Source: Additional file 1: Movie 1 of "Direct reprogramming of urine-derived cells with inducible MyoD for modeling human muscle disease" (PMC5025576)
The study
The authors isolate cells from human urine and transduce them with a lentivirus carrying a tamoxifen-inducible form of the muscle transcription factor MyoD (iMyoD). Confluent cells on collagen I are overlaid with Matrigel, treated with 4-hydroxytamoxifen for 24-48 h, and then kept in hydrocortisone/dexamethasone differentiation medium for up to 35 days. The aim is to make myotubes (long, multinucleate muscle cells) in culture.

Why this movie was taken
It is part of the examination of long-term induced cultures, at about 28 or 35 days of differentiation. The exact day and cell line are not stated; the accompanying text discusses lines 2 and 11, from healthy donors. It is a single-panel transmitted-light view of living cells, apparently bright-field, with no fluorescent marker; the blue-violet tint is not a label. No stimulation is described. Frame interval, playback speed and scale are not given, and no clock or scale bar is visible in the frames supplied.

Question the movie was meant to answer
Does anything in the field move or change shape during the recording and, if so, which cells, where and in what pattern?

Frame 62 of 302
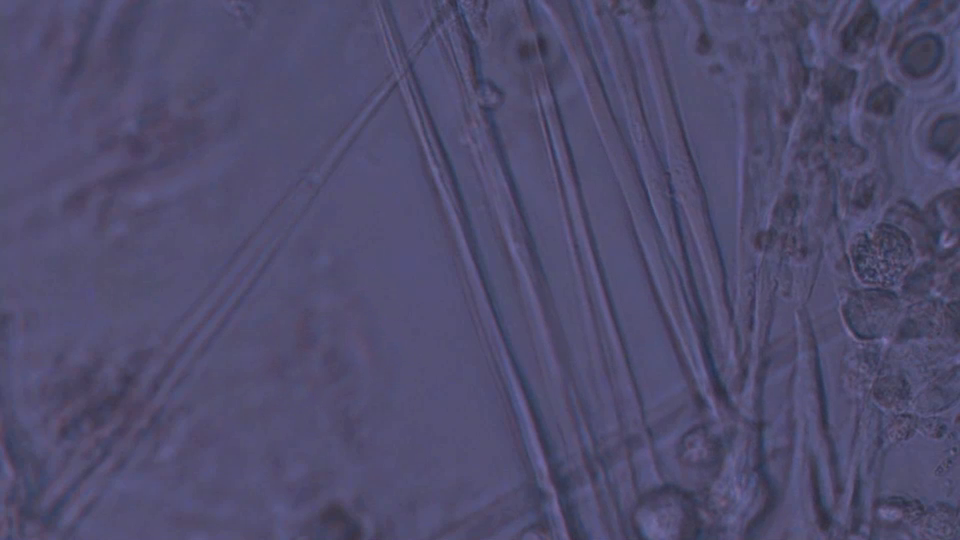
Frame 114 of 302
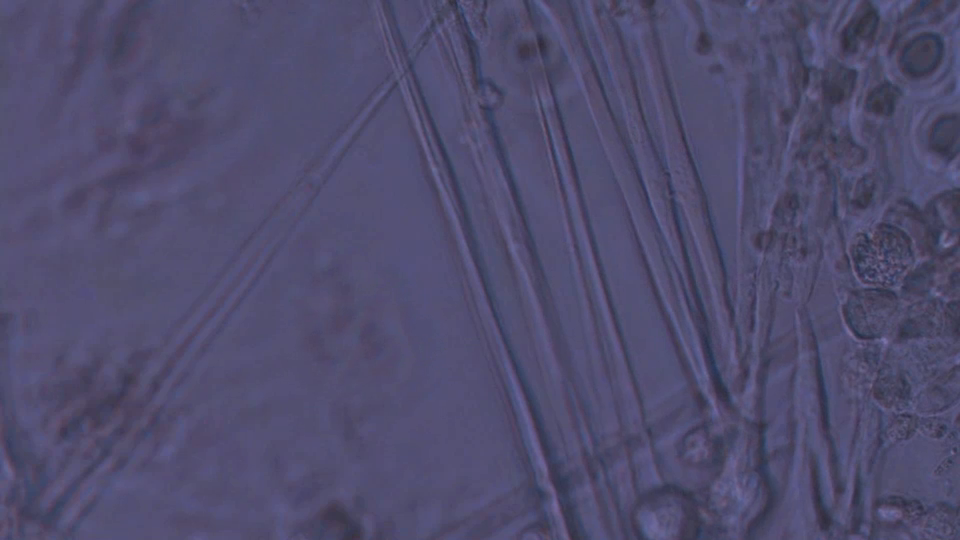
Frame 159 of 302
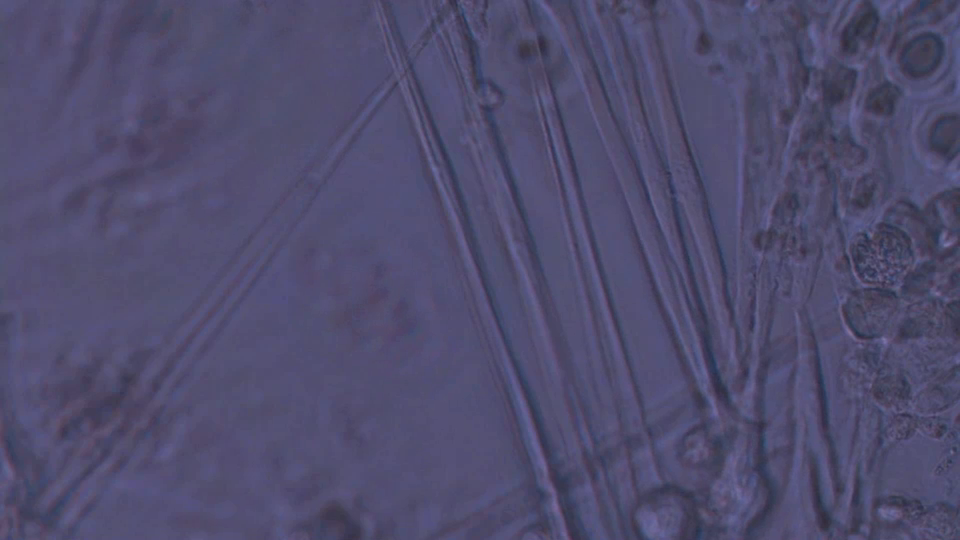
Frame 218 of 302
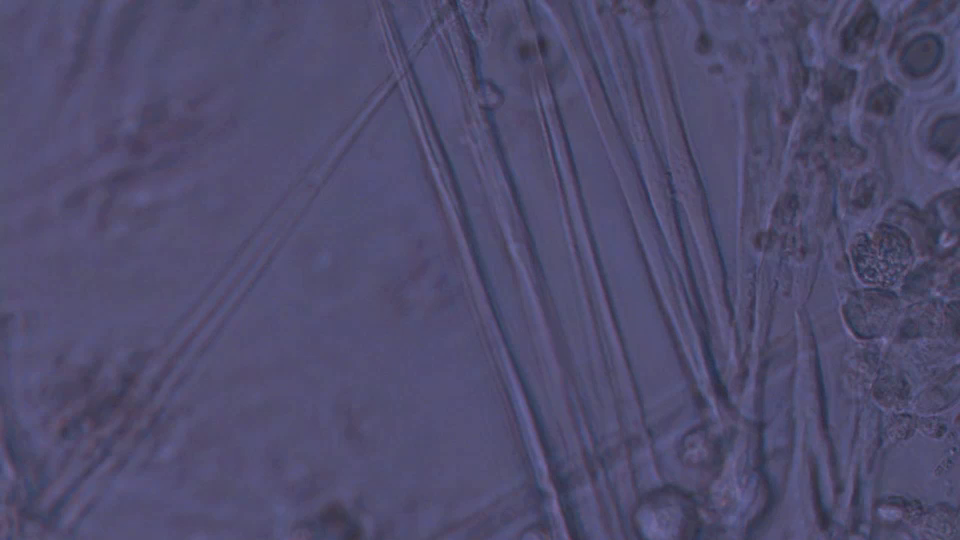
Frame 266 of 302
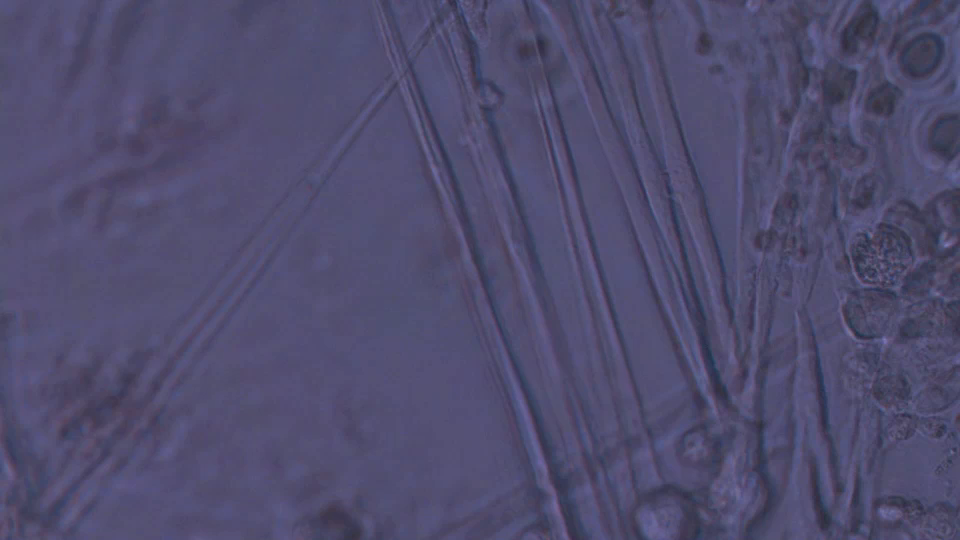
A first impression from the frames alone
The second contractile source usually fires just after the junction twitch, as if triggered by it. By the notes' measurements, six of the eight activations of the far portions (32, 45, 107, 245, 262, 293) begin within about three frames after a junction twitch starts, where chance would give about two. In the last two strong beats the far portions follow by about three frames. Most junction twitches still fail to recruit them. This looks like intermittent transmission between two contractile units that share an anchorage. Stretch activation, gap-junction or partial-fusion coupling, or a shared input outside the field are possible (inference). Separate activations at 11 and 223 argue against one cell simply pulling both places. Eight events are few, and onsets are read to only two or three frames.

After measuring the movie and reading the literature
Two muscle-cell regions sometimes fire as one
In one field of lab-made human muscle cells, a steadily twitching knot and a quieter neighbouring stretch usually act separately, but in five of 19 beats both jerk together, and the knot then moves about 1.6 times further than in an ordinary beat.

The claimed order cannot be shown from this movie. Only one of eight upper-bundle activations follows a junction twitch, five of eight start in the same frame, and two are unlinked. The file refreshes only every two or three frames, and stepped onsets favour the upper bundle once and the junction once. The decisive tests of cause (calcium, voltage, coupling block) were not done in the source.

What is seen is two regions that can act separately. The junction twitches about every 15 frames, with 19 onsets; the upper bundle activates eight times. Three activations fall away from a junction onset, and 14 of 19 junction onsets have no simultaneous upper activation. In those beats the upper bundle hardly swings sideways, though it is tugged along its length.

The association is real but rests on few events. Exact coincidence is five of eight against half an event expected (p = 0.003), and p = 0.02 with one frame of slack. Symmetric windows of two or three frames give only p = 0.08. Timing the 259 event by its second step leaves four of eight (p = 0.007).

The more interesting measurement is amplitude. In all five joint beats the junction marker moves 3.9-4.8 px, beyond the largest of 13 junction-only beats, 2.9 px. Adding the two separate motions leaves 1.0-1.9 px unexplained. Scaling both motions up does fit, so no third moving unit is required, but the reason for the larger junction motion is open. Two observations cut in different directions: an upper bundle already contracted before the beat did not enlarge it (17 and 231), whereas at 259 the extra motion came with the upper bundle's second step, and a similar step at 293 added nothing. Joint beats may come a frame early, but that is post hoc and below the true sampling.

My reading, at about even odds, is intermittent electrical coupling between incompletely fused or branched myotubes. It is an inference. The nearest opened paper, PMC5095645, describes such coupling and its failures electrically in neuron-free rat myotubes; PMC6190753 shows several spike origins and partial recruitment in mouse networks. What remains new is the contraction counterpart in one field of reprogrammed human cells. A shared input, chance and non-linear mechanics remain possible.

Movie 2 has a single unit, so nothing repeats. The source paper reports twitching only; Figs 1-6 and the supplement contain no contraction data. Faster imaging with calcium would settle both direction and cause.

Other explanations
1. Junction twitch mechanically triggers the top. For: shared anchorage, passive tug on the top, 293 follows by 3 frames. Against: 14 of 19 junction onsets have no simultaneous top event (13 of 19 none within 3 frames); 5 of 8 are simultaneous. Probability 0.1.
2. Top triggers or advances the junction. For: joint beats about 1.3 frames early; at 30 the top is proportionally ahead. Against: 3 of 3 upper-only events evoke no immediate beat (11 and 223 precede one by 6 and 8 frames; 293 falls inside one); the advance is under one true sample; at 259 the junction is ahead. Probability 0.05.
3. Shared input or a third, larger unit outside the field. For: neighbouring fibres and side cells move further too. Against: no third spatial pattern is needed: two patterns, each scaled up (junction 1.34-1.67 times), fit the five joint beats with R2 0.98-0.99, and two components hold 84% and 12% of the variance, the third 2%. A shared input to both regions is not excluded. Probability 0.15.
4. Independent pacemakers, chance coincidence. For: eight events, p = 0.08 in wider windows. Against: p = 0.003-0.02 in narrow windows; enlarged beats. Probability 0.1.
5. Coincident activation with non-linear mechanics making the larger beat. For: excess at 259/262 tracks the second top step; displacement is not force. Against: a top already contracted before the beat gave no enlargement (17: 2.69 px; 231: 1.94 px). Probability 0.1 as a full explanation.
6. Artefact. Against: control patch at top right moves 0.21 px or less per beat. The codec does prevent ordering. Probability 0.05 or less for the motion itself.

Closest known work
Nearest: PMC5095645 (opened, passages). Neuron-free rat myotubes on microelectrodes: near-synchronous or propagating potentials, subthreshold potentials read as failed spread between partly fused cells or at bifurcations, varying spike amplitude. Same: intermittent transmission. Differs: electrical, rat, no motion measurement.
PMC6190753 (opened, passages). Aneural mouse myotube networks: sparse, then synchronised firing; spikes start at different sites, run in opposite directions, and not all electrodes join each spike. Same: several origins, partial recruitment. Differs: electrical, mouse, whole network.
PMC12143780 (abstract only): mechanical extending wave in bullfrog muscle; bears on passive spread.
PMC5025576 (source, opened): twitching only.
Left as new: the contraction counterpart, in one field of reprogrammed human myotubes, with joint beats in which junction motion is enlarged in 5 of 5.

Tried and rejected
- "Just after" as a rule: 1 of 8 follows, 5 of 8 simultaneous.
- My earlier statement that the top stays still in junction-only beats: withdrawn; sideways yes, but it is tugged along the fibres.
- My earlier argument that two patterns cannot fit joint beats: withdrawn. With unit weights they leave 1.0-1.9 px at the junction; with free weights they fit, R2 0.98-0.99.
- Ordering from codec steps: one onset each way, unresolved.
- Symmetric windows of 2 or 3 frames: p = 0.08, not significant.
- Top tension present before the beat enlarges it: not seen at 17 or 231.
- Phase reset after joint beats: next intervals 13, 16, 17, 14, 16, no consistent change.
- Movie 2 as a repeat: single unit.
- Not possible here: calcium or voltage imaging, coupling block, stretch, true frame rate.

